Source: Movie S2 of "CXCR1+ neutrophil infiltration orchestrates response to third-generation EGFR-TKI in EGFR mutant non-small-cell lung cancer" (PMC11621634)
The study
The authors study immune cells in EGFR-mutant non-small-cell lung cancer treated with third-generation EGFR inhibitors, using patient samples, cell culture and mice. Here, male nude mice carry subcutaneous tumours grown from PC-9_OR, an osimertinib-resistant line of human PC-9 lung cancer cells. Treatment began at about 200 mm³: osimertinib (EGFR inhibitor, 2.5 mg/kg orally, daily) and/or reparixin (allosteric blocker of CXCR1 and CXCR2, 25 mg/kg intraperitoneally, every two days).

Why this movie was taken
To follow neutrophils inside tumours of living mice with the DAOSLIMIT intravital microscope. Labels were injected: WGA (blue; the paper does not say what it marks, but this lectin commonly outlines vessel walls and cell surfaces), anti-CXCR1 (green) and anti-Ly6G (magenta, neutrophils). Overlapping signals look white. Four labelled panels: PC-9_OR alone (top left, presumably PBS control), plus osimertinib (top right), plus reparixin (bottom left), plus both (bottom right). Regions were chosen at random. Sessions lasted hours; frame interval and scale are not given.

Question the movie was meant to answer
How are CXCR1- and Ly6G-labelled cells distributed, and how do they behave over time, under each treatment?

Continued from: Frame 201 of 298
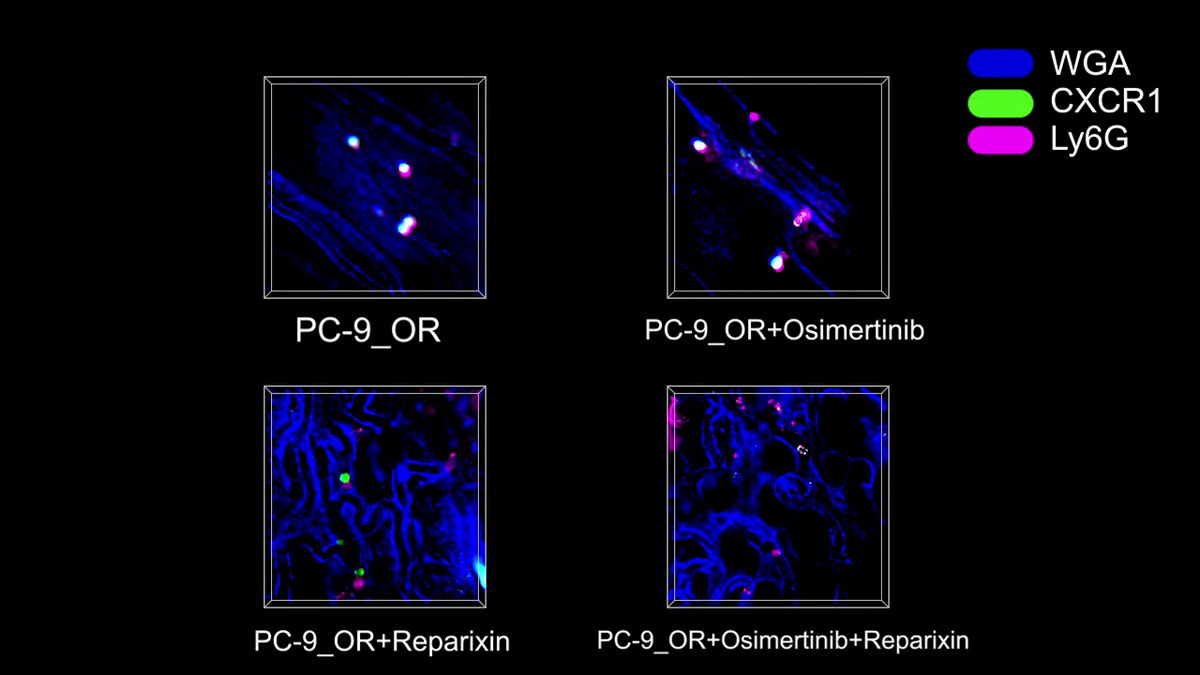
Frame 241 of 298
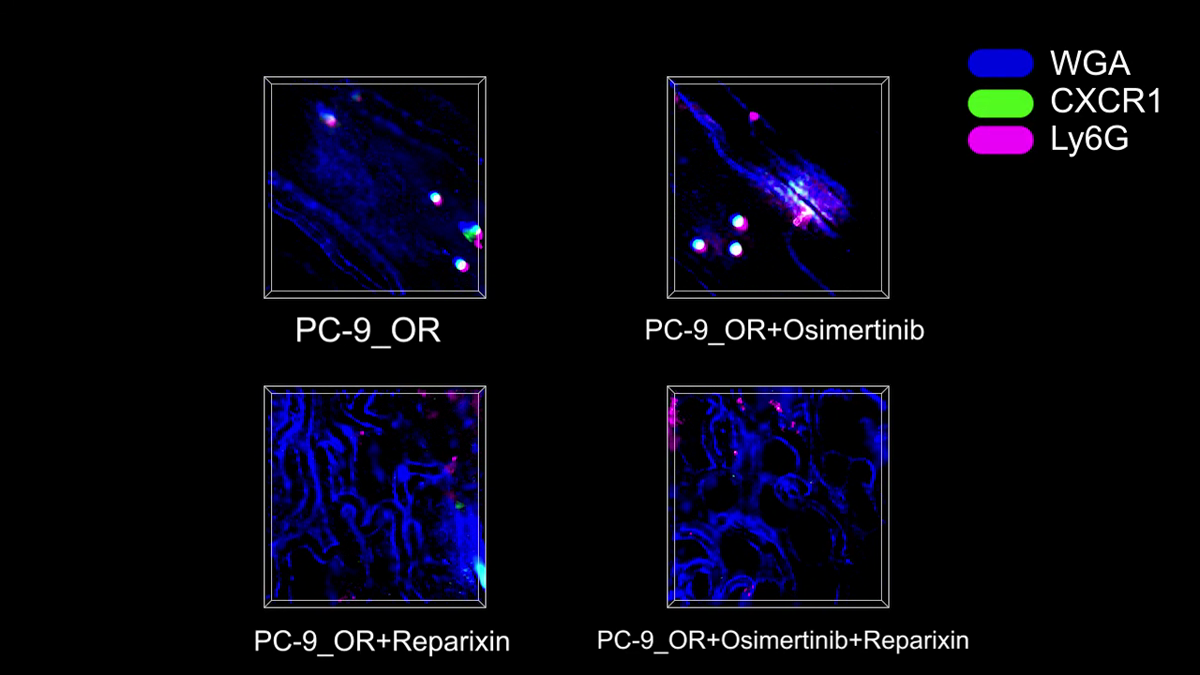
Cells under osimertinib continue down the strand route: one moves from its head, past midway, to the anchored mass, probably passing onto the branch before that lane empties. Bright WGA/CXCR1/Ly6G-rich material then enters at the strand's head and, one step later, fills the region around the mass as parallel streaks. Because such patches travel as far per step as the free cells alongside, they are probably whole cells passing beneath fibrous tissue that blurs and splits their signal, rather than granules meeting an obstruction. The mass and thin-strand cell persist, while three separate free cells gather nearby.

The untreated tumour's group drains downstream to a lull, then a new burst follows the same path, with one CXCR1/Ly6G-separated body near the exit, possibly a faster cell or touching pair.

Under reparixin alone, brief single CXCR1/Ly6G pairs alternate with near-emptiness. With both drugs, the rim-labelled body creeps on around its ring, turns into a cluster of spots among lodged specks, and is gone, as the first visitor was. Meanwhile the Ly6G body on the other ring follows its predecessor's path by about two diameters per state, showing some CXCR1 before it leaves.

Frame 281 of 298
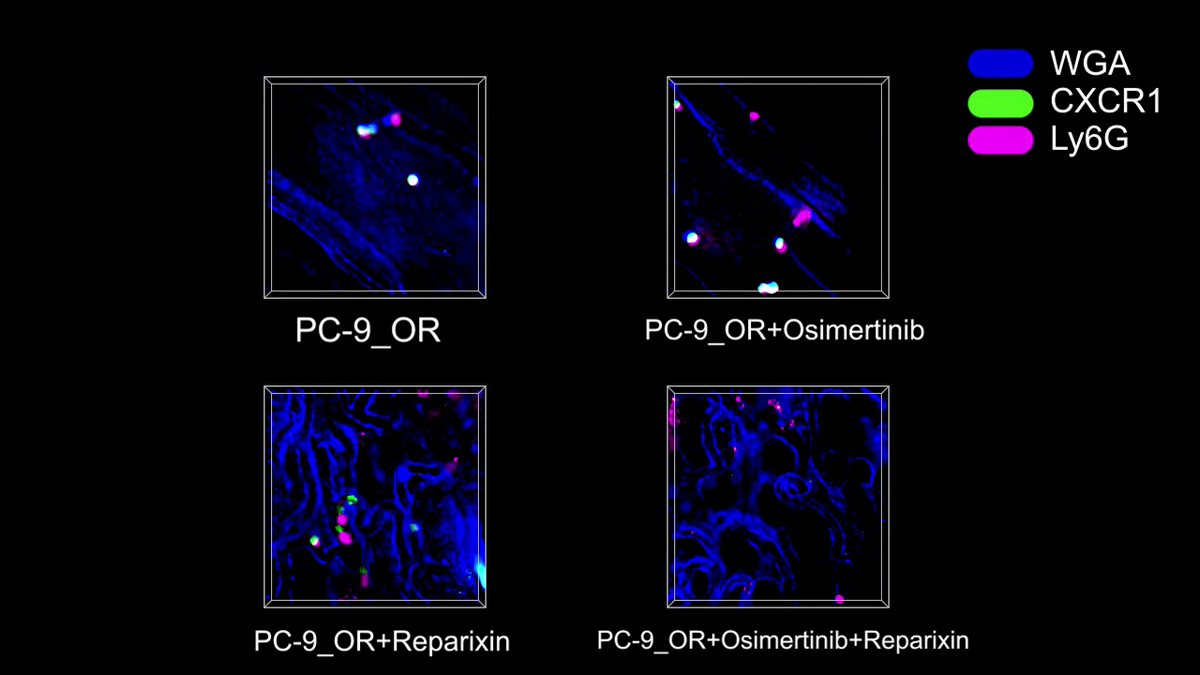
Under osimertinib, labelled material keeps pulsing down the strand, while the anchored mass outlasts every pulse. The WGA/CXCR1-rich streaks around it thin as granular signal appears midway, then brighten again. A later pulse, mostly Ly6G, descends from the strand's head and spreads around the mass, then clears to leave it compact. With the passers gone, the mass is nearly all Ly6G. It carried its own CXCR1 in earlier quiet moments, so that signal has faded from the held cells, as it has from the thin-strand cell, while passing cells still arrive CXCR1-bright. Bleaching or loss of the antibody could do this as well as receptor loss. Free cells arrive in bursts with a complete lull between, ending with a touching pair; the thin-strand cell stays.

The untreated tumour sends at least two more groups downstream before new arrivals follow.

Under reparixin alone, entry builds from one CXCR1/Ly6G pair, through emptiness, to a crowded group with irregular CXCR1 shapes, perhaps neutrophils deforming in narrow vessels. Receptor blockade clearly permits such bursts here.

With both drugs, specks persist through a lull, until a cell-sized Ly6G body without clear CXCR1 appears at the margin, where two earlier visitors entered.

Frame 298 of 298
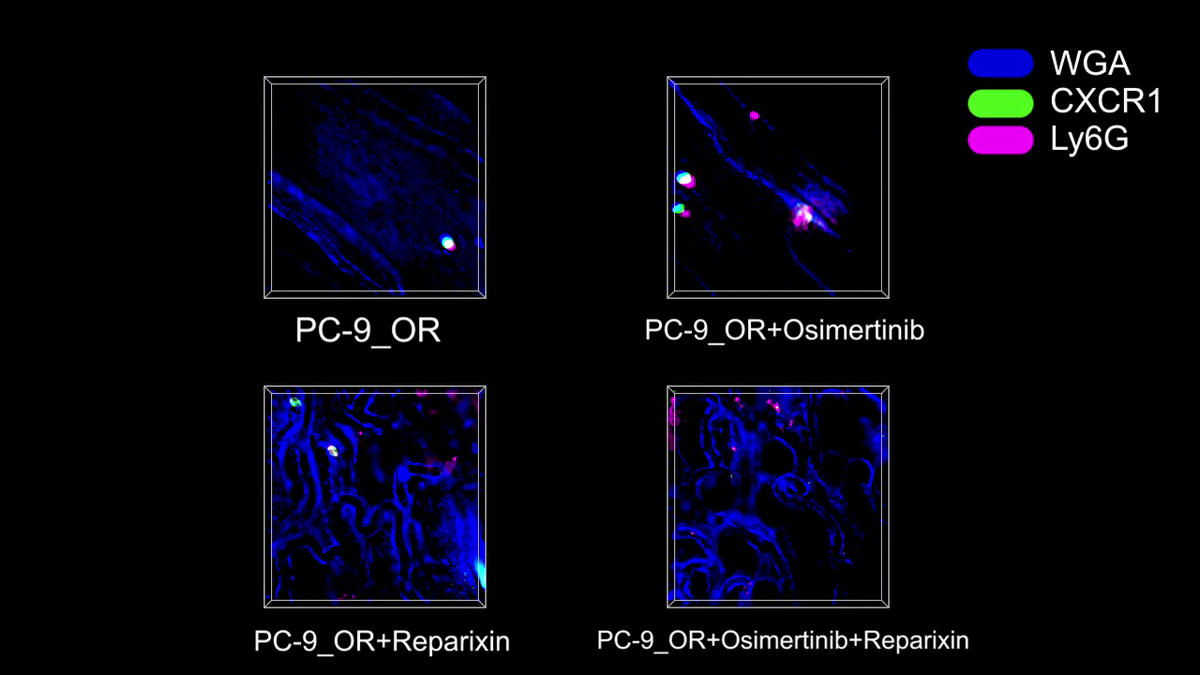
Flow keeps moving neutrophils through these tumours to the end, while retention stays local. In the untreated tumour, several double-labelled cells fit the familiar downstream steps. The touching pair cannot be matched securely, and a later arrival is the only cell left.

Under osimertinib, the free cells clear, then granular signal descends the strand and reaches the anchored mass, which brightens and regains CXCR1 and WGA as the strand empties. This supports passing material, rather than receptor recovery, as the source of the mass's changing CXCR1. The mass and thin-strand cell persist as two new cells appear at the edge.

Under reparixin alone, the crowded group clears to near-emptiness, then another CXCR1/Ly6G burst thins to two bodies. With both drugs, the marginal Ly6G body moves slightly inward and is gone, while specks remain lodged.

Reparixin therefore does not abolish neutrophil entry here. The longest retention is under osimertinib, but one region per treatment cannot attribute that to the drug.

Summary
Host neutrophils, reported by Ly6G and mostly carrying CXCR1 label, pass through stable WGA-outlined tissue in human tumour xenografts. Blood flow probably carries most of them. The frame interval is unknown, so times are frame numbers. In the untreated tumour, nearly all double-labelled cells can be followed from one recorded state to the next: they advance about six cell diameters in one direction, by similar but unequal steps, in bursts separated by lulls, and none is held (1–298).

Under osimertinib, free cells move the same way by similar steps, while a compact mass of one or a few cells and one cell on a thin strand persist from 1 to 298. Granular signal moves down the main strand at the pace of the free cells and passes the mass (5–21, 229–241), so it is probably whole cells blurred by overlying tissue, not an obstruction.

Under reparixin alone, CXCR1/Ly6G bodies arrive in bursts between near-empty periods (95, 123, 281, 298). Their labels are separated by almost a cell diameter in directions fixed by place, as expected of cells moving fast through winding channels. With both drugs, cells pass one or two at a time. Two apparently follow the same track from the margin around a looped outline (55–151 and 117–235), and two more share another ring (179–213). They move about two cell diameters per state or less, with brief gaps where they fade. Specks mostly stay lodged, but their CXCR1 fades.

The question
The movie answers this partly. It shows distribution and behaviour within four regions, but not treatment effects. CXCR1 and Ly6G usually travel together: in streaming cells without treatment (89, 123), in passing cells under osimertinib (49, 89), in side-by-side signals under reparixin (89, 298), and in most visitors with both drugs (117, 179). Typical recorded states show about five moving labelled cells without treatment, three under osimertinib, two under reparixin and one with both drugs. Reparixin therefore does not abolish entry of CXCR1-labelled cells. That ordering is suggestive only: counts fluctuate widely, fast cells spend less time in view, tissue architecture differs, and each treatment has one random region. Long retention is seen only under osimertinib among moving-cell regions here, but in the study's companion H1975_OR movie Ly6G-labelled cells stay put in all four tumours, including the untreated one. Vessel exit and receptor activity are not shown.

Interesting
1. Held cells lose CXCR1 label while keeping Ly6G. The thin-strand cell has almost none by about 185, and the anchored mass fades steadily to none by 281, whereas passing cells stay bright. The combination specks lose CXCR1 too, to about a tenth. CXCR1 could be internalised or shed after ligand exposure, but fading in cells and specks alike makes bleaching or antibody loss likelier. I am confident of the fading, not the cause. Fresh anti-CXCR1 and a bleaching control would test it.

2. Untreated neutrophils arrive in convoys, and one close pair stays together while turning (95–111). Bursts could reflect intermittent perfusion, and the pair a true aggregate, though cells also catch one another by chance (123). I am fairly confident of bursts, less so of adhesion. Fluorescent dextran with timed imaging, and platelet or integrin blockade, would help.

3. With both drugs, successive cells take the same route at much the same pace, quicker along the curved outline and slower around the ring (55–95, 117–163, then 117–151 and 185–235). A pace set by place suggests slow flow in a narrow winding vessel, whereas crawling along a shared wall or gradient would also keep them on track. I am confident of the shared route, not the mechanism. Timed imaging with a plasma dye would show whether the channel is perfused, and integrin blockade would test crawling.

